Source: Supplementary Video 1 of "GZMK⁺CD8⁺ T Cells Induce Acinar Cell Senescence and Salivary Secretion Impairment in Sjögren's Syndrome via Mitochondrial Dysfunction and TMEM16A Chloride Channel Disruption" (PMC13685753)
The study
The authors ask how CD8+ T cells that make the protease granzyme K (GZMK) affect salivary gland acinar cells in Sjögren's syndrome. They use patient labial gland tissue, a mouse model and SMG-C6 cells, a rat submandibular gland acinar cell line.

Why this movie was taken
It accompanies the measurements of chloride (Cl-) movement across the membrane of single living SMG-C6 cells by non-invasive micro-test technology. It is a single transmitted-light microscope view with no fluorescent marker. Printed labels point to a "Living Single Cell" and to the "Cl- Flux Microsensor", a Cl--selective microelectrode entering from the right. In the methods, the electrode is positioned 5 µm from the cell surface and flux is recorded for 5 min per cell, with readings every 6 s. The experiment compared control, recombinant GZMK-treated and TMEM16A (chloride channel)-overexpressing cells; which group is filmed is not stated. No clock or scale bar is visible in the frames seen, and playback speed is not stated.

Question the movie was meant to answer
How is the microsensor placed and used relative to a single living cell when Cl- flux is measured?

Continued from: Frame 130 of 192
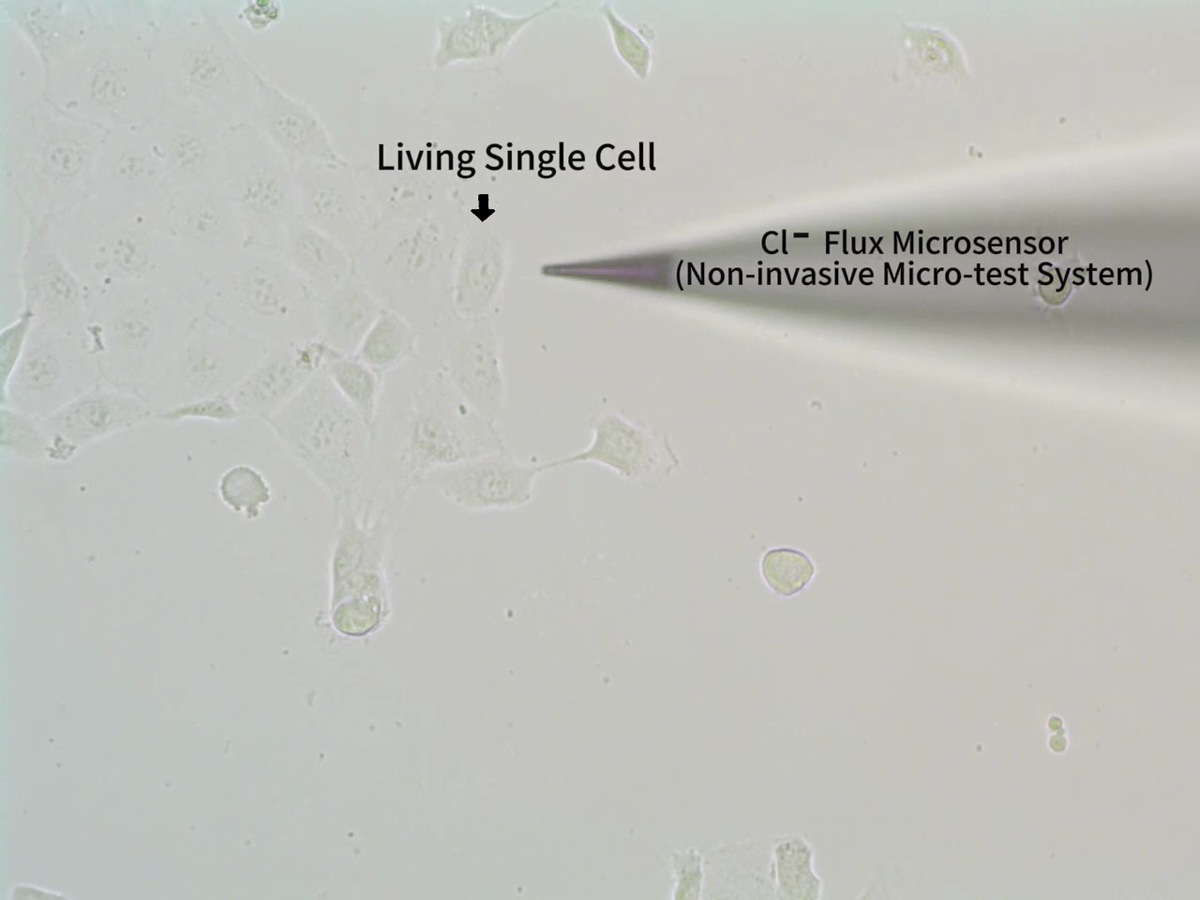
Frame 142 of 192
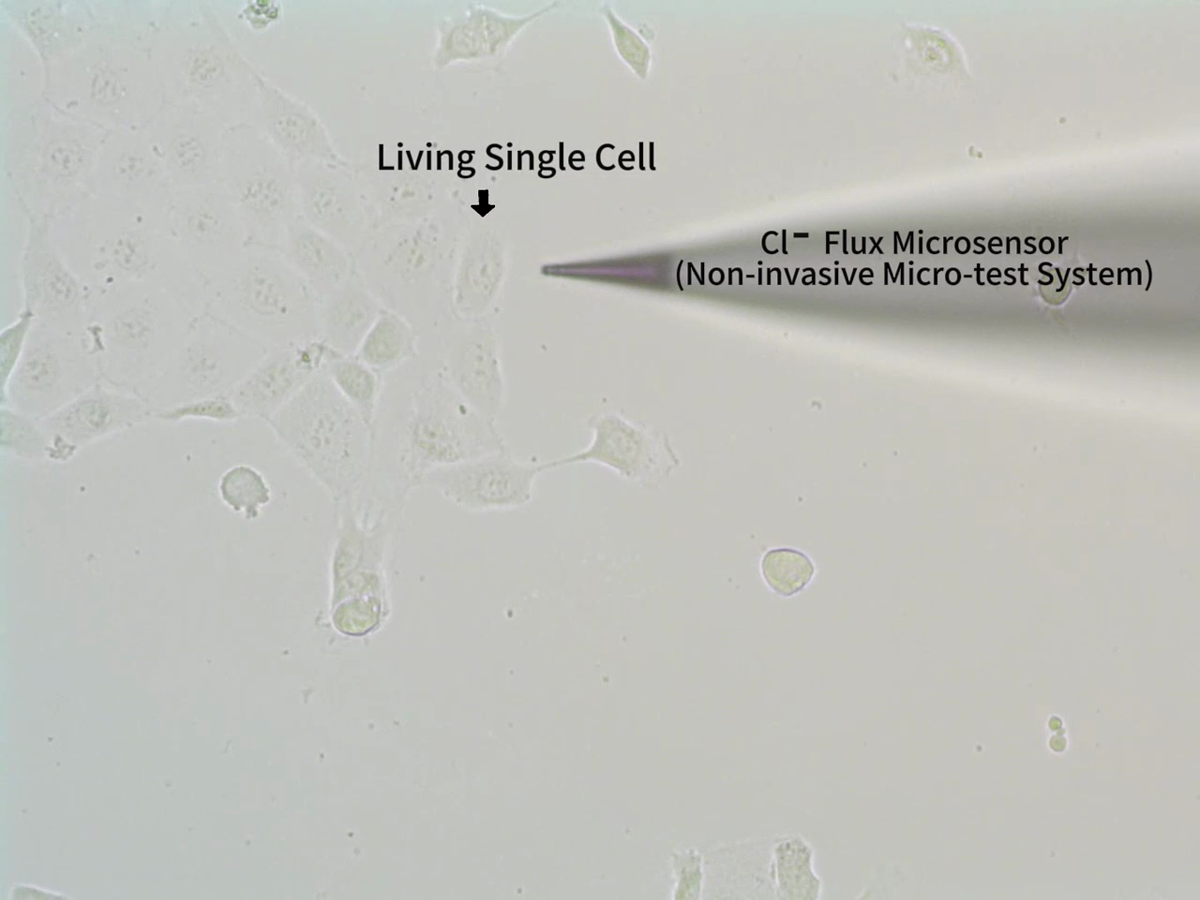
The labelled cell and its neighbours did not visibly change while the sensor stayed at the far position. This is the recorded far pause once more. Its end was never filmed, so how long the tip normally stays away cannot be predicted.

Whatever Cl- the cell was moving during this pause, its charge has to be balanced. In salivary acinar cells studied elsewhere, Ca2+ opens K+ channels along with TMEM16A. The K+ leaving keeps the membrane negative inside, which sustains the drive for Cl- to exit (PMC12939591). Without that partner current, the voltage would quickly move toward the Cl- equilibrium and net Cl- loss through the channel would slow, even with TMEM16A open. A lower flux in treated cells could thus also reflect weaker K+ conductance, Ca2+ signalling or NKCC1 loading. The still outline cannot separate these.

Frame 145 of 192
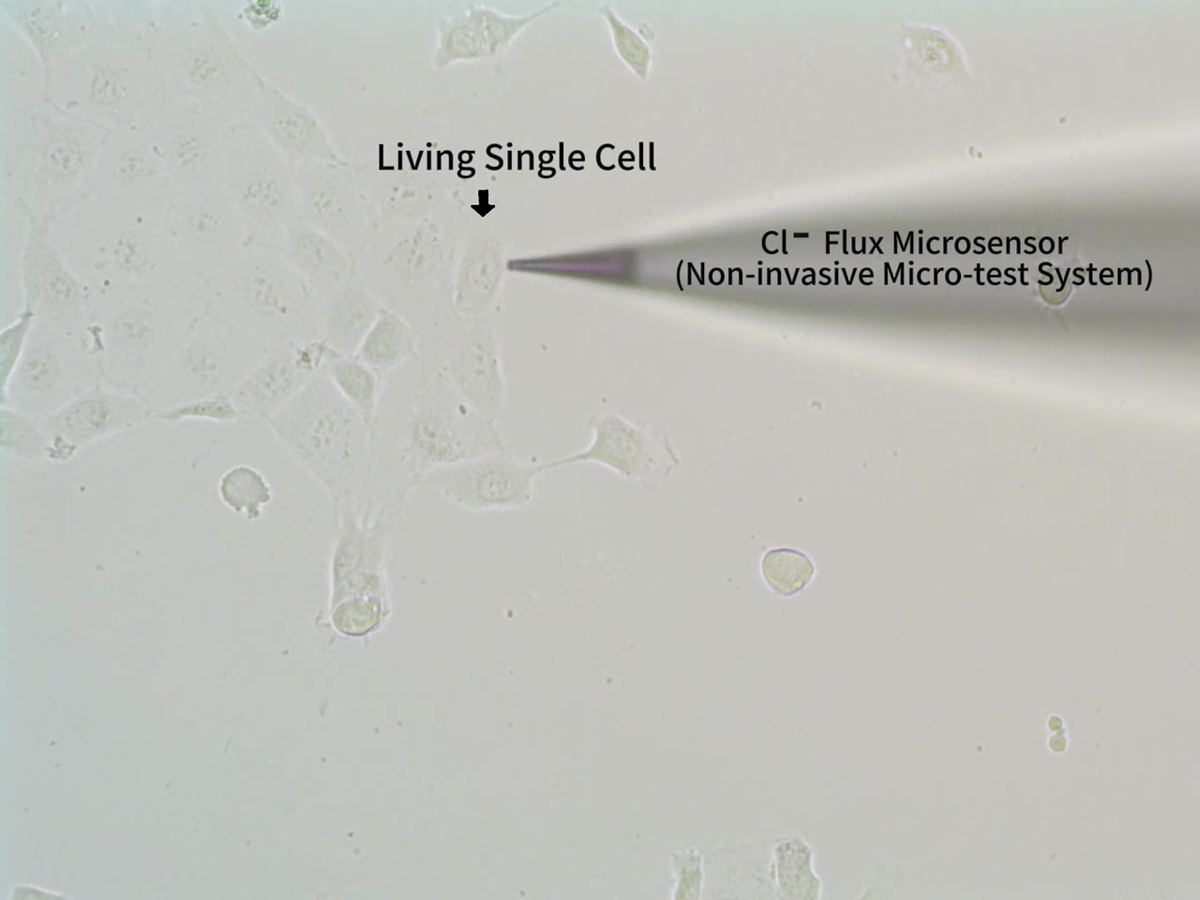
The labelled cell appears beside the sensor tip again because the clip has started over a third time. Between frames 144 and 145 the tip, the loose particles and a slightly shifted rounded cell all reset in a single step, so no return to the membrane was filmed and the repeats do not refine any flux estimate.

Nor does the movie explain what sets the cell's Cl- flux. In other work, extracellular GZMK activates the receptor PAR1 on lung fibroblasts (PMC3128063). It also cleaves PAR2 on epithelial cells, where it drove ERK and arrestin signalling without the Ca2+ rise that trypsin causes (PMC9321427). If acinar cells respond in the PAR2 way, GZMK might act more on channel abundance than on Ca2+ gating of TMEM16A, although a Ca2+ effect through another receptor remains possible. That is speculation here, since the treatment group is unknown. Separating the two would need Ca2+ imaging and measurement of TMEM16A protein at the membrane; the sensor reports only their combined outcome.

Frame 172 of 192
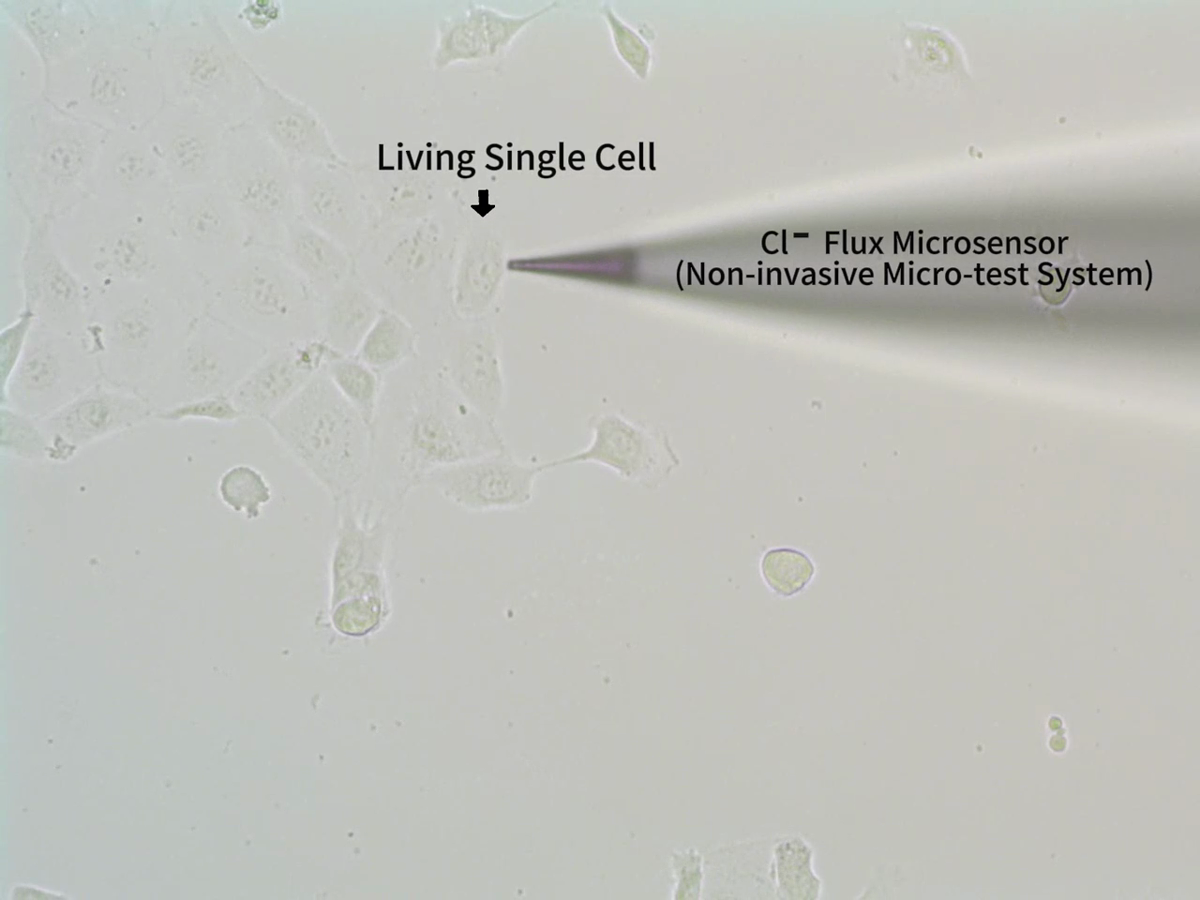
The labelled cell and its neighbours did not visibly change, with the sensor tip beside the same stretch of free membrane. This is the opening near hold shown for a fourth time and adds no new recorded time.

The cell's unbroken contact with the sheet matters for what "single cell" means. In intact salivary glands, gap junctions couple acinar cells, letting small ions and messengers such as IP3 pass between them, and Ca2+ signals are seen to spread into neighbours (PMC8352588). If these SMG-C6 cells are coupled too, which brightfield cannot show, the targeted cell's TMEM16A activity could partly follow signals from its neighbours, and some of the Cl- it releases could have entered through them. The sensor would still read flux at one patch of membrane, but that flux might reflect the state of a small group. Comparing cells with and without neighbours, or blocking gap junctions, would test this.

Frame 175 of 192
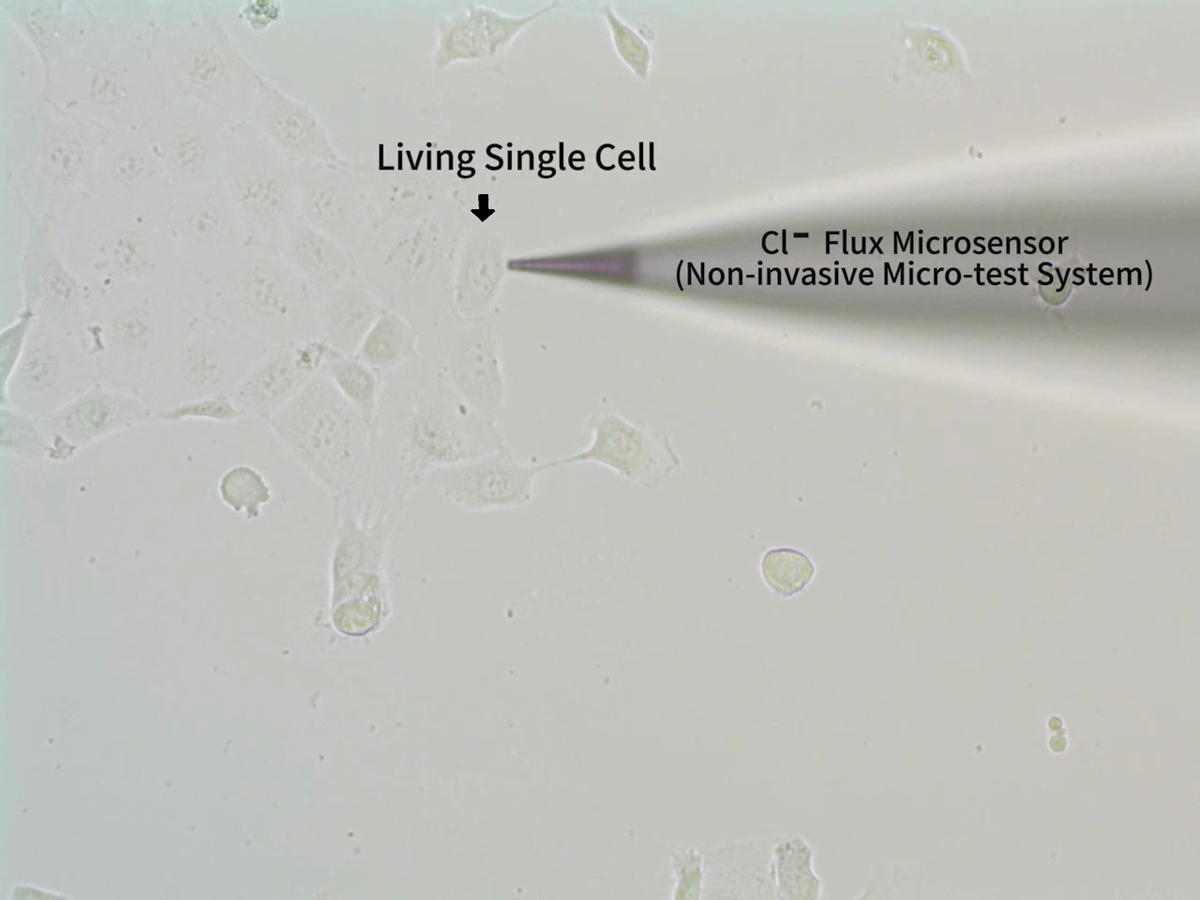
The labelled cell and its neighbours did not visibly change over these three frames, which again repeat the recorded near hold beside the same stretch of free membrane.

A cell has only a limited store of Cl-. If it released Cl- steadily through TMEM16A for the full 5 min recording described in the methods, of which this short clip can be only a part, it would have to take Cl- up elsewhere, or its store would run down and the efflux would fade. In an acinus, NKCC1 on the basolateral side does most of that refilling. In this flat cell, uptake could occur on the underside, through neighbours, or beside the channels, where it would partly cancel the measured efflux. A small reading at this patch therefore need not mean that TMEM16A is closed, and brightfield cannot show where either protein sits.

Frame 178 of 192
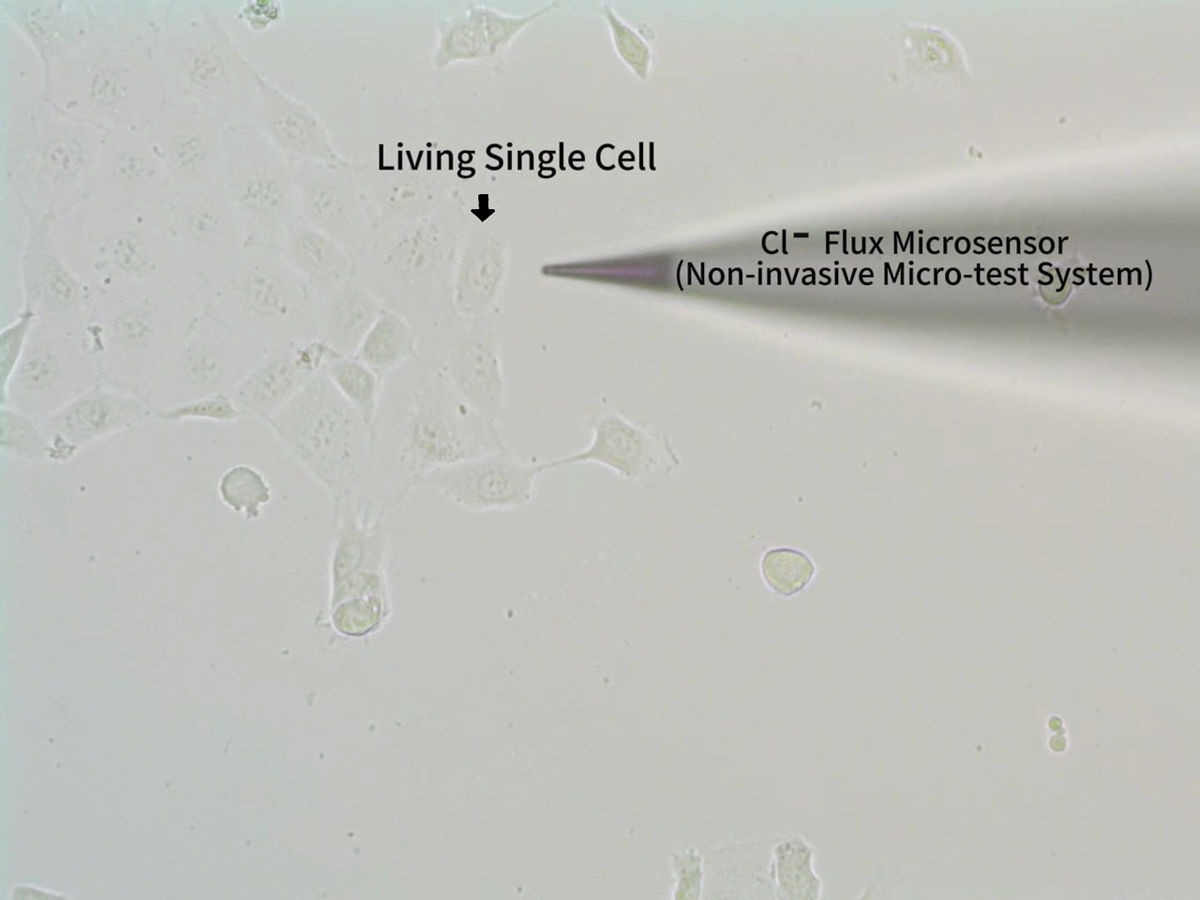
The labelled cell is shown at the moment the sensor leaves its free edge, in the same single withdrawal replayed once more. The tip is about a quarter of a cell width out at frame 177 and three quarters by frame 178, exactly as at frames 33 and 34. The cell's free edge and its contacts with the sheet stay put, so the one departure that was recorded left no visible tethering or retraction.

What the cell releases may not be Cl- alone. In other work TMEM16A also passes some HCO3-, and salivary acinar cells can secrete both anions. Liquid-exchanger Cl- electrodes are usually only moderately selective, so HCO3- or organic anions leaving the cell could add slightly to the apparent Cl- signal, although Cl- probably dominates. Replacing HCO3- in the medium, or blocking TMEM16A, would test this. The view cannot tell which anions are crossing the membrane.

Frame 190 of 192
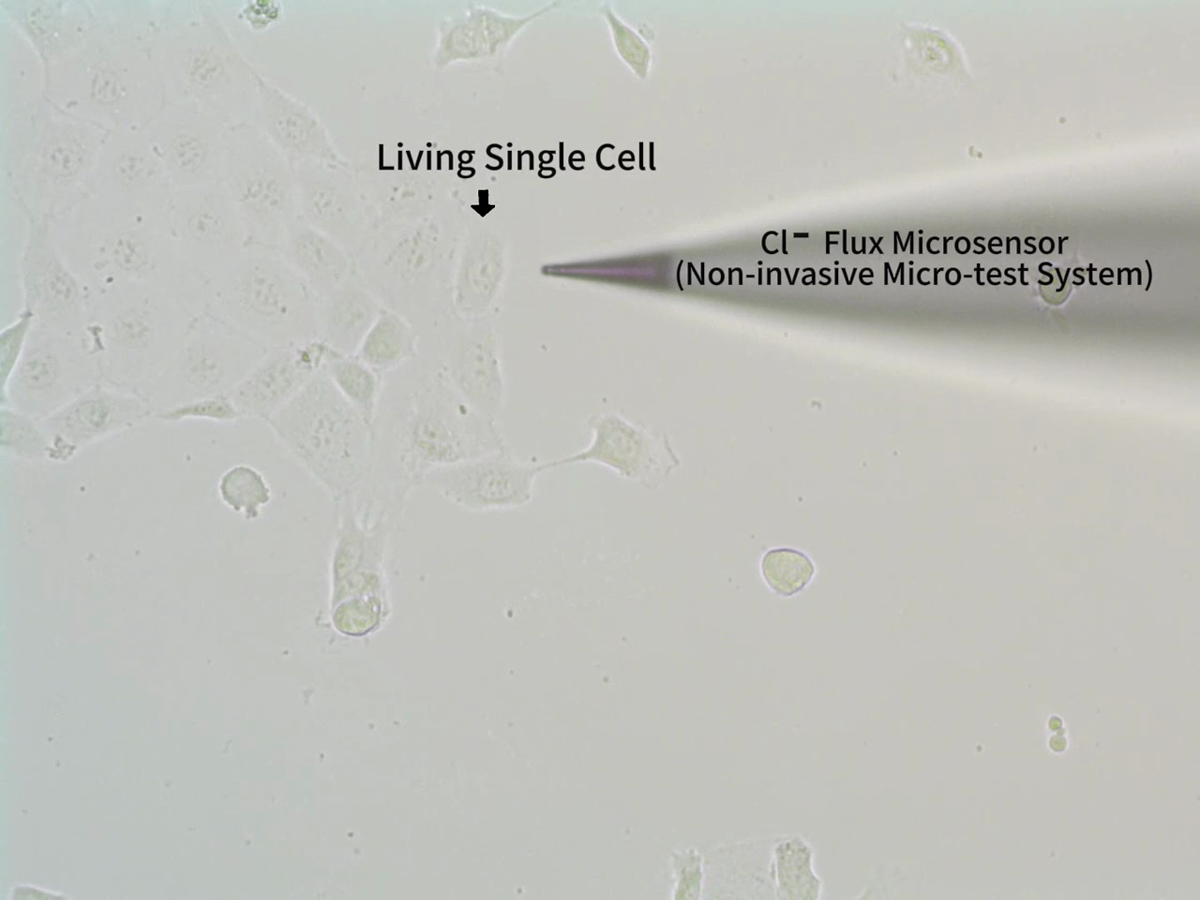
The labelled cell and its neighbours did not visibly change while the sensor held at the far position. This is the same far pause seen before, with the loose particles again on the same drift. No return has been filmed in any pass, so the movie documents the outward step but not its completion as a cycle.

The cell's intact outline also bears on what a flux would mean. Salivary acinar cells studied elsewhere hold about 40 to 60 mM Cl-, less than the medium but well above equilibrium (PMC12939591), so Cl- leaves through open TMEM16A. If the membrane were badly damaged, its voltage would collapse and Cl- would probably leak in, with swelling. No swelling or blebbing is visible here, which argues against gross injury but not a mild leak, particularly as the recorded stretch is short. If GZMK lowered Cl- efflux, a viability test would be needed to separate altered transport from membrane damage.

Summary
Salivary acinar cells drive fluid secretion by moving Cl-: NKCC1 loads it, Ca2+-activated TMEM16A releases it, and Na+ and water follow. Net Cl- transport leaves a small gradient in the medium just outside the cell. Here a spread SMG-C6 cell at the edge of a sheet kept its outline, nucleus and neighbour contacts, while the sensor sat beside its free edge and then moved about three quarters of a cell width farther out.

The movie is one 48-frame recording shown four times. The tip holds near for frames 1–32, withdraws at frames 33–34 and stays far to frame 48. At frames 49, 97 and 145 it is back at its start in a single step, and in the same step loose particles in the medium jump back to their first positions and then retrace the same paths. The withdrawals at frames 81–82, 129–130 and 177–178 are therefore the first one replayed. No return of the tip was filmed, so the measurement's cycle cannot be timed. The cell showed no tethering, blebbing or shrinkage, but in so short a recording that says little about its Cl- transport, which stayed invisible. Only the medium moved steadily, as a slow particle drift mostly toward the sheet.

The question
The movie answers the question partly. Placement is clear: the sensor is held at the free edge of an intact-looking, adherent cell, with no dent or pull (frame 1). Use is shown by one quick withdrawal along roughly the sensor's own axis (frames 33–34), followed by a pause (to frame 48). This fits reading Cl- at a near and a far point to calculate net flux by Fick's law, as this technique does in other work (PMC12035745). The return to the same patch, a repeating routine and the cell's response to an approaching tip are not shown. Without a scale bar, clock or trace, the 5 µm gap, 6 s timing, flux and treatment effect cannot be checked. The tip lies over the bright rim of the cell's margin, so any clear gap may be partly in height, which cannot be judged.

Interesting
1. The "single" cell touches a sheet. If gap junctions couple it to its neighbours, as they do in intact glands (PMC8352588), its Cl- flux could reflect shared Ca2+ signals and ions. The contact is clear; coupling is a guess. Dye transfer, or flux with and without a gap-junction blocker, would test it.

2. A lumpy rounded cell and a pair of small touching round bodies lie outside the sheet. The rounded cell shifts by about 1% of its width while the spread cells stay fixed, which suggests loose attachment; its lumps show no clear growth. It could be dying or detaching, and the pair could be apoptotic fragments or yeast. My confidence is low. Annexin V and DNA staining, plus culture for contamination, would distinguish these. The answer matters if GZMK affects survival.

3. A thin process joins two cells below the target. It could be a retraction fibre, a late division bridge or a tunnelling nanotube. The link is fairly clear, its identity uncertain. Longer time-lapse, with actin and tubulin staining and a midbody marker, would help, and dye transfer would test continuity.

